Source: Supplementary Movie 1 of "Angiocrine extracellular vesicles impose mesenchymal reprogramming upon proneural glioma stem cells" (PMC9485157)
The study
The authors grow patient-derived human glioblastoma stem cells, of proneural or mesenchymal subtype, with endothelial cells, with medium conditioned by endothelial cells, or with extracellular vesicles from them, and ask how the tumour cells' growth pattern, shape, markers and movement respond.

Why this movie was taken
It is the control condition of a conditioned-medium experiment. Proneural line GSC1079 is incubated in medium conditioned by its own cultures (mixed 1:1 with fresh medium); a companion movie uses endothelial conditioned medium instead. Single panel, transmitted light, greyscale, no fluorescent marker. The methods give an Incucyte S3 live imaging system, 10x, one image every 30 min for 7 days; the interval and span of this file are not printed, and many of its frames are repeats. No clock or scale bar is visible in the first and last frames.

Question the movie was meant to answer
In their own conditioned medium, how do the cells arrange themselves over time, as single cells or in groups, and do they attach, spread or move?

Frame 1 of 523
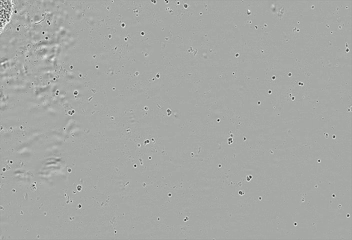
These are proneural glioblastoma stem cells (line GSC1079), seen by the way each rounded cell refracts light. In serum-free culture, such cells usually grow as floating neurospheres: single cells divide, or meet and stick through adhesion molecules such as cadherins, and with little integrin grip on the dish they hold to each other more than to the plastic. Spheres thus grow by both division and merging. Here the cells sit in half fresh, half self-conditioned medium. Apart from the supplements of the fresh half, in glioma stem cell culture usually EGF and bFGF (PMC7045630), the growth factors, matrix proteins and vesicles around them are of their own making. The control sets the baseline against which endothelial secretions are judged: do the cells stay rounded and gather, or attach, spread and migrate?

At the start the population is mostly dispersed. Small round cells lie singly across the well, with a few pairs and tight groups of three or four, which could be recent divisions, cells that met, or incomplete dissociation. None shows a flattened body or extended process, so firm attachment is not evident. The fainter specks and short rods among them are probably debris or dead-cell fragments. The dense, granular mass at one edge might be a pre-existing aggregate, but it is cut off by the field and its identity is uncertain. One frame cannot show movement or viability.

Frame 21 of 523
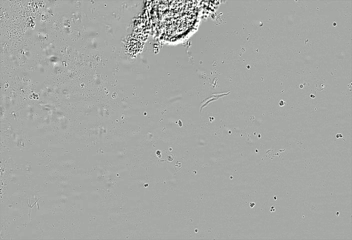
The stem cells remain rounded and mostly separate, and what moves most is floating aggregates carried by the medium. A large granular mass entered beside the dispersed cells, left, and was followed by a lobed mass with one smoothly rounded edge. Neither could have grown from these sparse singles so quickly, so they are probably preformed spheres or clumps with loose material drifting through. This makes a floating aggregate the likelier reading of the mass cut off by the edge at the start.

Away from the masses, many cells keep their spacing after a shared shift of the whole field, so they have settled but are not migrating. At least two former singles are now tight groups of two or three, one beside a neighbour that has disappeared; division or contact could explain this. Other singles are gone, perhaps swept off or captured by a passing clump. The long filament travels and turns freely, so it is probably a fibre rather than a spread cell.

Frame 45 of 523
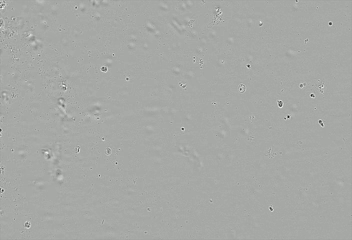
The stem cells still show no spreading, and the large aggregate looks like a preformed neurosphere drifting in the medium. It left the field, returned with a compact, smooth-edged body trailing looser granular material, shifted sideways and is now gone. The body kept much the same size and outline throughout, so cell-cell adhesion probably holds it together while the loose trail, perhaps weakly bound cells and dead material, rearranges around it.

Several settled cells in its path were present before it returned and missing once it had shifted. Capture by the sphere or sweeping by flow could explain this, but no joining is visible. Farther from its path, a group of rounded cells keeps its spacing, which suggests they rest in place or hold the dish weakly.

One small pair or doublet appears to move stepwise toward these stationary neighbours. That slightly qualifies the earlier statement that settled cells do not migrate, although without visible protrusions it may be rolling or drifting. No new sphere has formed from the singles.

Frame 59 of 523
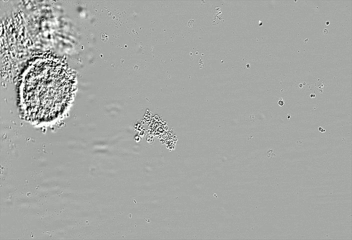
The neurosphere-like body is back beside the settled cells, and a second kind of group has arrived: a loose, grape-like raft of rounded cells. The rounded body, roughly fifteen cell diameters across with a sharp rim and densely granular interior, is probably the earlier sphere drifting in again, held together by cell-cell adhesion and perhaps trapped matrix. Its size matches the earlier visit. It looks taller than wide, but so do the isolated single cells, so most of the apparent oval is probably a squeeze of the image and the body is close to a sphere. It still trails granular material.

The raft, in contrast, has individually visible cells and a ragged outline, so its contacts are probably fewer or looser. It appears fully formed and holds many more cells than the singles missing nearby, so local division or gathering cannot readily explain it. It may have been shed from the trail or carried in from elsewhere.

Several singles vanished before the sphere re-entered, which fits displacement by flow better than direct capture by its compact body. Away from the masses, most settled cells keep their spacing. One doublet moves about its own length and turns, but shows no protrusions, so rolling remains likely. No cell has spread.

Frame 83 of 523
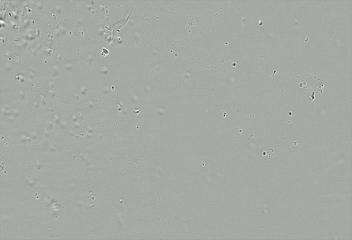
The loose raft meets the neurosphere without being absorbed, so contact alone has not fused these groups. The raft first drifts away as the sphere nearly leaves the field. Next the sphere returns with what is probably the same raft along its flank, then a raft of similar size appears alone, and now both are gone. In other work, touching neural stem cells stuck irreversibly within seconds (PMC3367915), so lack of time is a poor explanation. More probably the two only overlapped at different depths, or met through poorly adhesive, perhaps dying, surface cells. The raft goes from elongated to a folded, lobed shape, as expected if its cells are linked by few, flexible contacts, whereas the sphere keeps its smooth, rounded outline.

Among the settled cells, the largest body, perhaps a doublet, has disappeared while its smaller neighbour stays in place. One small group now has an extra part, and a rounded cell has come to lie beside a faint, persistent cluster. Arrival by drift or, for the small group, division could explain these changes. Blurred particles suggest that much material remains suspended. No cell has spread, and the drifting continues to outpace any aggregation from singles.

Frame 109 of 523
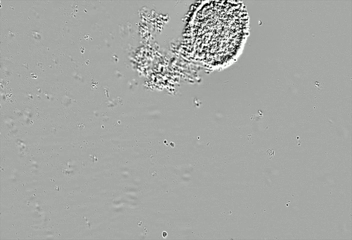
The neurosphere keeps its loose trail through each pass, so the two are probably physically tethered rather than simply carried side by side. The sphere leaves and returns with its sharp rim and a diameter within about a tenth of before, at most slightly larger, while the trail points in different directions and refolds. Weakly joined cells or sticky material, perhaps matrix or DNA from dying cells, could form such a flexible link. Small rosettes and grape-like clusters also pass through; they appear already formed, so local growth cannot account for them.

The singles hold the dish more weakly than I suggested. The long-standing group of rounded cells stayed put until just before the sphere's latest return, then lost members and broke up, probably through flow. The rounded cell beside the faint cluster left early, so that contact made no lasting bond. The faint cluster itself stays fixed, as does a small body the trail swept over; these may be attached remnants or marks on the plate. No cell has spread.

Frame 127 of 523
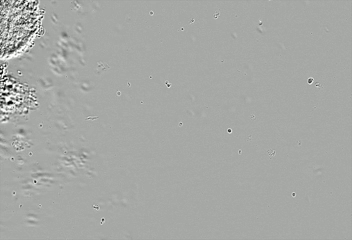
The stem cells are still a largely floating population, and the singles turn over through drift faster than they build groups. The neurosphere leaves the field, taking its trail with it, then re-enters at another edge, partly cut off, with a granular mass close by. That mass is probably the same trail, still tethered, though the join lies near the edge. Small rounded bodies now stud the sphere's visible rim; they could be captured singles, loosening surface cells, or a rougher face turned into view. Blurred clumps nearby are probably suspended at other depths.

Most free singles and doublets have been replaced by others, so these are not lasting residents. A few small bodies and the faint cluster keep their positions, supporting attached remnants or plate marks. A rounded cell has arrived beside one of them, while a dark body near the faint cluster has gone. Neither change shows adhesion, and no cell has spread.

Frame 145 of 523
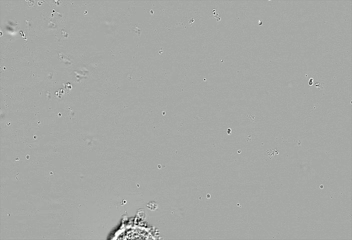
Two single stem cells now hold their places long enough to change shape, so not every single is simply passing through, as my last note suggested. The round cell beside a small fixed fragment becomes uneven, then elongated, and the round cell nearest the fixed faint cluster turns oval, then two-lobed. Both stay put while the sphere comes and goes, so these are probably the same cells. Division is plausible, since daughters of a weakly attached cell would stay paired. Blebbing, early attachment or a captured neighbour could look similar, and neither shows a flattened edge or process.

The neurosphere drifts almost fully into view and then out, and a sphere partly cut off appears at another edge, fringed with rounded cells. Whether it is the same one is uncertain; if so, the fringe could be another face, its trail or loosely bound cells. More scattered singles and short chains now lie across the field, having arrived too suddenly for growth, probably by drift or settling.

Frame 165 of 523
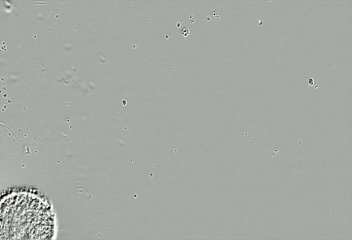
The stem cells remain rounded and keep turning over by drift, and the two that changed shape now give little support for division. The cell beside the fixed fragment has lost its elongated, two-part outline and is round to oval again. A small round body appeared next to it and then left, so a separating daughter is possible, but a reversible shape change or a passing neighbour would look the same. The two-lobed cell near the faint cluster is gone, while the cluster stays, so that cell never held firmly.

A neurosphere drifts along the edge and then further into view. Rounded cells fringe one side while the other is smooth, so they probably cling to part of its surface rather than forming a full outer layer. The clump on its flank is no longer visible there, through rotation or detachment. A compact rosette appears beside a single cell, already assembled and too suddenly for growth. No cell has spread.

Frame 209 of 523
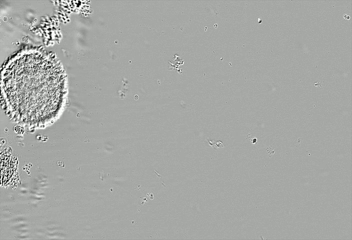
The neurosphere keeps its size and sharp rim while it leaves and returns three times, at different edges, ending almost fully in view, so its cells still hold together firmly. Rounded cells stud several parts of the rim, including the side I called smooth: the studding is wider than my last note said, and edge shading may have hidden some. In one of its absences many small ready-made groups lie scattered across the field, then are swept away. A loose raft now touches or overlaps the sphere's upper rim and a small compact cluster lies against the opposite rim, but no sign of fusion shows.

Small groups remain unstable. The rosette loosens into a short group of a few cells in place and is then gone, so weak contacts or rotation are likely. The cell beside the fixed fragment has left too, while the fragment stays. A compact body appears by the faint cluster, looks three-lobed, then round, and shifts about a cell diameter or two; without protrusions, rolling is likelier than crawling. No cell has spread.

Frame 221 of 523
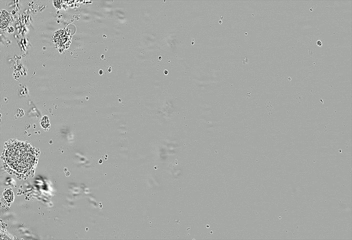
The stem cells now appear in spheres and clusters of many sizes, but this is probably another sample of a floating culture, not growth. The large neurosphere is gone, a sparse field of singles and small groups follows, then that is replaced too. The faint cluster, the fragment and a small bright mark that had kept their places through every earlier pass all vanish in the same step. Such marks are unlikely to come loose together, so the imaged field has probably shifted, and cells cannot be followed across this interval.

The sphere now near the edge is about half the former one's diameter, with individually visible cells around its rim. It is probably a different, smaller neurosphere; the old one is unlikely to have shrunk that far. Compact clusters and a ragged string of loose groups lie near it, perhaps gathered by flow. One cluster carries a clear, thin-walled blister, possibly a swollen dying cell or a bubble. Across both populations the free cells stay rounded, with no clear spreading.

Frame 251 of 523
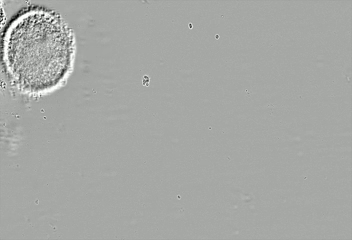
The stem cells remain in suspension, and at least two large aggregates now share the well, so a returning body need not always be the same one. The smaller sphere and its string of clusters leave, and large bodies then appear at the edge. One, flanked by loose rounded cells, stays partly cut off while a smoother neurosphere enters separately. That smoother sphere, probably the one now almost fully in view after a brief absence, keeps its width and sharp rim as it shifts, so drift explains its arrival, while cell-cell adhesion probably holds it together. It is nearly a tenth wider than the large sphere last seen before the field changed; slow growth of that sphere would fit, though it could be another.

Its rim carries few obvious loose cells, whereas the grape-like groups seen beside the other bodies suggest weaker contacts. Small clusters pass through already assembled, and none is seen joining a sphere. The open field now holds few singles; displacement toward the edge, settling elsewhere or capture could each explain this, and no capture is visible. No cell has spread.

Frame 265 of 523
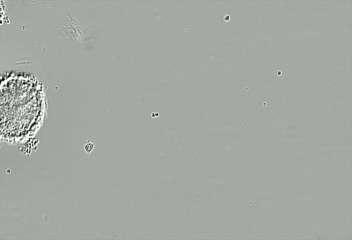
The stem cells remain a floating culture of spheres, small clusters and singles, and drift still replaces the visible sample faster than any growth or aggregation could. The smooth-rimmed neurosphere leaves, a sphere with a separate ragged cluster beside it shows at another edge, and a smaller sphere now lies partly out of view. It is about a fifth shorter than the smooth one, with a rougher rim and coarser interior. That is roughly half the volume, so it is probably another sphere: rotating a nearly round body could not shrink it so much.

A grape-like cluster of rounded cells now touches or overlaps its lower rim. This might be the ragged cluster, captured or carried along, or cells loosening from the surface; no joining is visible. A two-cell group has also appeared, and recent division or adhesion could explain it.

A faint small cluster in the open field keeps its place while its neighbours change, so cell turnover here reflects drift, not a shifted field. No cell has spread.

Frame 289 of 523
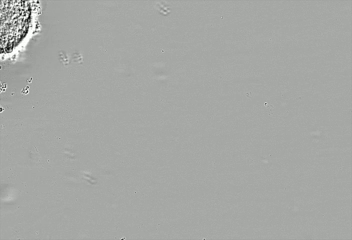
The stem cells stay in floating spheres and loose clusters, and the open field is now nearly empty of in-focus singles, through displacement rather than any visible gathering. The smaller sphere leaves, and a smooth-edged one appears at the rim of the field. A large neurosphere then comes fully into view, about a third taller than the smaller one, before moving mostly out again. It is within a few percent of the earlier smooth sphere in size, so it is probably the same body drifting back rather than the small one grown.

This sphere carries a raft of rounded cells along one flank while the opposite rim is fairly clean, so the raft is either held by weak surface contacts or merely overlapping. The partly hidden sphere now shows a few rounded cells on its rim, with loose groups nearby, but no shedding or capture is visible.

The two-cell group was lost early, so its origin stays unresolved. The faint cluster holds its place, and two small bodies that arrived at the lower edge have also stayed, suggesting settling or weak attachment. No cell has spread.

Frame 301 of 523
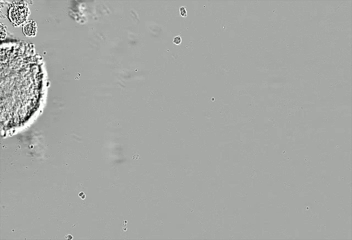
The stem cells show more size classes of floating group, but these arrive by drift and no sphere is seen to form. The neurosphere leaves, and separate round cells briefly lie where it had been, close together without joining. A large sphere then appears at the same side and those singles are gone. They might be hidden beneath it, captured or swept away.

Rounded cells crowd one shoulder of this sphere and a small round body touches its rim, while most of the rim stays smooth. Nearby lie two small, compact spheroids that touch but keep separate outlines, the larger about a fifth of the big sphere's height. They could be younger neurospheres, built by division, merging or both. A doublet is also new, of unknown origin.

The faint cluster and lower-edge bodies persist until the large sphere arrives, then are no longer recognisable, so weak attachment or a field shift is possible. The blurred, elongated bodies seen briefly are probably suspended material; no clear spreading is visible.

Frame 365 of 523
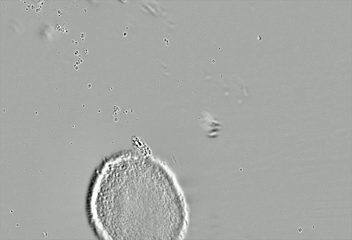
The large neurosphere is now clearly bigger. It leaves and returns several times, and once shows whole far out in the field, with a sharp rim all round and slightly egg-shaped. There it is about a quarter wider than the last large sphere seen whole, roughly twice the volume if that was the same body. Each later view keeps about this size, so different cropping cannot explain it. Division inside the sphere, or uptake of cells and smaller groups, could add the volume; a different, larger sphere cannot be excluded. In several partial views its flank bulges and is crowded with rounded cells, which may be material joining it, but no join is seen and other views are smooth.

An elongated raft now touches the upper rim with its own outline intact, so it is weakly held or only overlapping. Nearby lie loose strings of bodies smaller than the earlier single cells, probably fragments of dead cells.

The two compact spheroids left early. The doublet rounds into one oval body, stays nearly in place, then vanishes without clear separation. Small fixed marks lost at the earlier field change return with the same spacing, so the field has moved back near its first position. A long filament and fine-tailed bodies are probably fibres or debris; no cell has clearly spread.

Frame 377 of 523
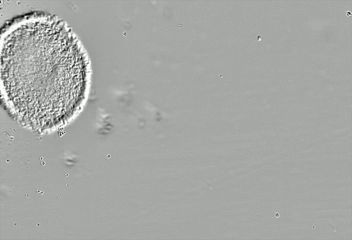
The large neurosphere is displaced without coming apart: it leaves an almost empty field, then a similar one appears at another edge. It is probably the same sphere, since its width is about the same and the outline stays sharp, as expected if cell-cell adhesion holds it together. No change in size would be expected over so short a step, so this neither adds to nor weakens the case for growth. The coarser interior probably reflects rotation or focal depth.

The raft on its upper rim is gone, and only a small cluster now lies at the lower rim. Shedding, rotation or a chance overlap could explain this, but detachment is not visible. The loose strings are gone too, and other small bodies lie beneath the sphere, with blurred groups suspended beside it.

A few small bodies keep their places throughout, so the field has not shifted and they have settled or stuck. One that had stayed put is later missing, with a similar one several diameters away, so drift or replacement is likely. No cell has spread.

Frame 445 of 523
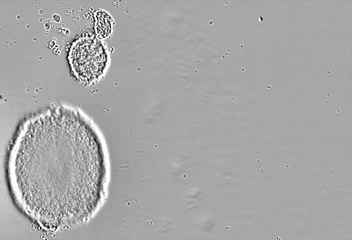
The large neurosphere holds together as it drifts out, returns and is twice seen whole or nearly so. Its diameter changes by only a few percent, slightly upward, so any growth is slow here. Smaller groups come and go around it. One grape-like cluster lies across its rim, with its cells still distinct within the sphere's outline. A similar cluster next bulges from another part of the rim with loose cells around it, and finally a few cells overlap the lower rim. If these are the same cells, they are riding on the surface as the sphere turns, without yet blending in; separate groups overlapping at different depths would look alike.

A smaller spheroid, a bit over a third as tall, now touches a compact cluster. The narrow contact could be early merging, but each keeps its outline and no joining is visible.

Meanwhile one small rounded body, probably the same throughout, moves steadily toward the sphere until lost among similar bodies, while another holds its place until late. Without visible protrusions, rolling or slow drift is likelier than migration. Many tiny bodies, probably debris or dead-cell fragments, then appear suddenly; no cell has spread.

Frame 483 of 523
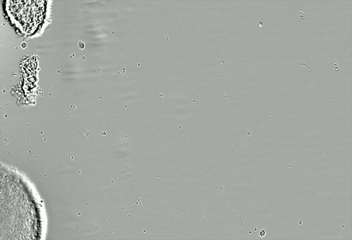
The stem cells remain in floating groups, and the large neurosphere shows no loosening. It leaves, returns at the edge, gives way to a ragged, lobed mass, then a sphere of the same kind reappears and drifts mostly out again. Its height stays within a few percent whenever it can be measured, so it is probably one body held together by firm cell-cell adhesion, and any growth over this interval is too small to tell from the cropping.

The contact between the smaller spheroid and compact cluster remains unresolved. A spheroid of similar width soon lies cut off by the edge, where any partner would be hidden, so merging gains no support. A similar spheroid now lies near an elongated, ragged raft. The raft could be a piece of the lobed mass, but no breakup is visible.

One small particle keeps almost the same place throughout, so the groups move rather than the field. The few rounded singles show no visible processes, and no cell has spread.

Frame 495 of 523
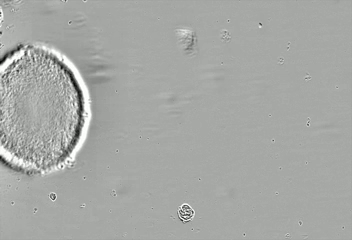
The stem cells still live as floating, ready-made groups. The large neurosphere drifts out and then mostly back into view, sharp-rimmed and rounded, with no sign of breaking up. Firm cell-cell adhesion probably holds it together, while two or three rounded cells at its lower rim may be weakly bound or merely touching. The smaller spheroid and ragged raft have left, so whether they would have merged stays unknown.

One rounded body near the lower edge, wider than most single cells and already uneven inside, stays in place long enough to look split into about four lobes at much the same overall size, then disappears. It is probably a tight group of a few cells turning or coming into focus; cleavage of a large cell or blebbing of a dying one could look similar. A compact spheroid, two to three times as wide, now lies several of its own diameters away. It is too large to have grown from that body so quickly, so it probably drifted in as a young neurosphere.

Two small bodies keep their places throughout, so the field has not shifted. No cell has spread.

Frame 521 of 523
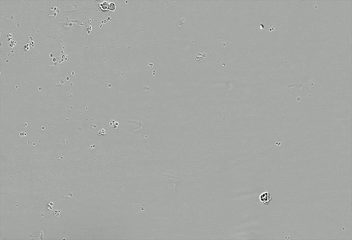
The stem cells end the film still rounded and unattached. The large neurosphere nearly leaves, and a similar sphere then lies against the upper part of the same edge, next against the lower part, and is finally gone. A second, coarser aggregate showed beside the first as it left, so identity across these views is not certain, although the later sphere is plainly as large as the earlier one. Each visible rim stays sharp, so firm cell-cell adhesion probably persists, but cropping prevents an exact growth check.

Many small bodies now lie scattered and in loose groups near that edge. They are far too few to be a broken-up sphere, and many are smaller than intact cells, so debris or dead-cell fragments are likely. A compact cluster, smaller than the earlier spheroid, and a touching pair have also appeared, of unresolved origin.

Two small bodies keep their places, so the field is fixed. In self-conditioned medium, visible cells favour floating groups, with no clear spreading or active migration; how the spheres first formed was not captured.

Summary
GSC1079 stem cells grow here as a floating culture. Cells probably hold to one another through adhesion molecules such as cadherins, with little grip on the dish. Times are given as frames, because the interval is not printed. The file holds about 84 distinct images, each repeated for six or seven frames.

At frame 1 most cells are rounded singles, pairs or small groups, with an aggregate cut off by the edge. From about frame 21 ready-made aggregates drift through. A sharp-rimmed neurosphere with a loose granular trail is clear by frame 33 and returns many times. At frame 214 the imaged field probably shifts, and by frame 339 it is back close to its first position. In between, a smaller sphere, compact clusters and ragged groups appear (frame 221), and at least two large spheres share the well (frames 239–265).

The main change is size. Compared only over neighbouring frames, the large sphere looks constant, but from visit to visit it becomes larger. Its diameter is up by about an eighth at frames 176–213, a quarter at 283, more than half at 345–377 and three-quarters at 495. If this is one nearly round sphere, its volume grew about fivefold. The film ends at frame 521 with small clusters, pairs and scattered bodies, some probably debris.

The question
The movie answers much of this. In their own conditioned medium, the cells exist as rounded singles, small clusters, loose rafts and compact neurospheres, and the largest sphere seen increases through the film while staying smooth and compact. No visible cell clearly flattens, extends a process or crawls. A few small bodies keep their places, so some material settles or sticks weakly, but most movement is drift or rolling.

How the first spheres formed is not resolved. They arrive already formed, the visible sample keeps turning over, and no merging or sphere-building division is captured. The companion movie in endothelial medium gives the contrast: there a sphere stays in view, sends out processes and spreads over the dish.

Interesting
First, the large neurosphere probably grows. Its size steps upward over visits and then stays up, apart from clearly separate smaller spheres. The largest step, between frames 283 and 345, roughly doubles the volume and follows views with a bulging, cell-crowded flank, so uptake or merging may add to division. I am fairly confident of the size change, less of identity and cause. Isolating one sphere per well, measuring volume, labelling DNA synthesis with EdU and adding differently labelled cells would separate these.

Second, smooth spheres and grape-like rafts meet or overlap without visible fusion (frames 70, 365, 433). Neural stem cells can stick within seconds of contact (PMC3367915), so these rafts may be poorly adhesive or dying, or lie at another depth. I am confident of the two forms, but not of the cause. Confocal stacks, cadherin staining and a viability dye would help.

Third, a cluster carries a thin-walled blister at frame 221, which could be a swelling, dying cell or a bubble. Confidence is low. Annexin V and a membrane-impermeant dye would distinguish them.

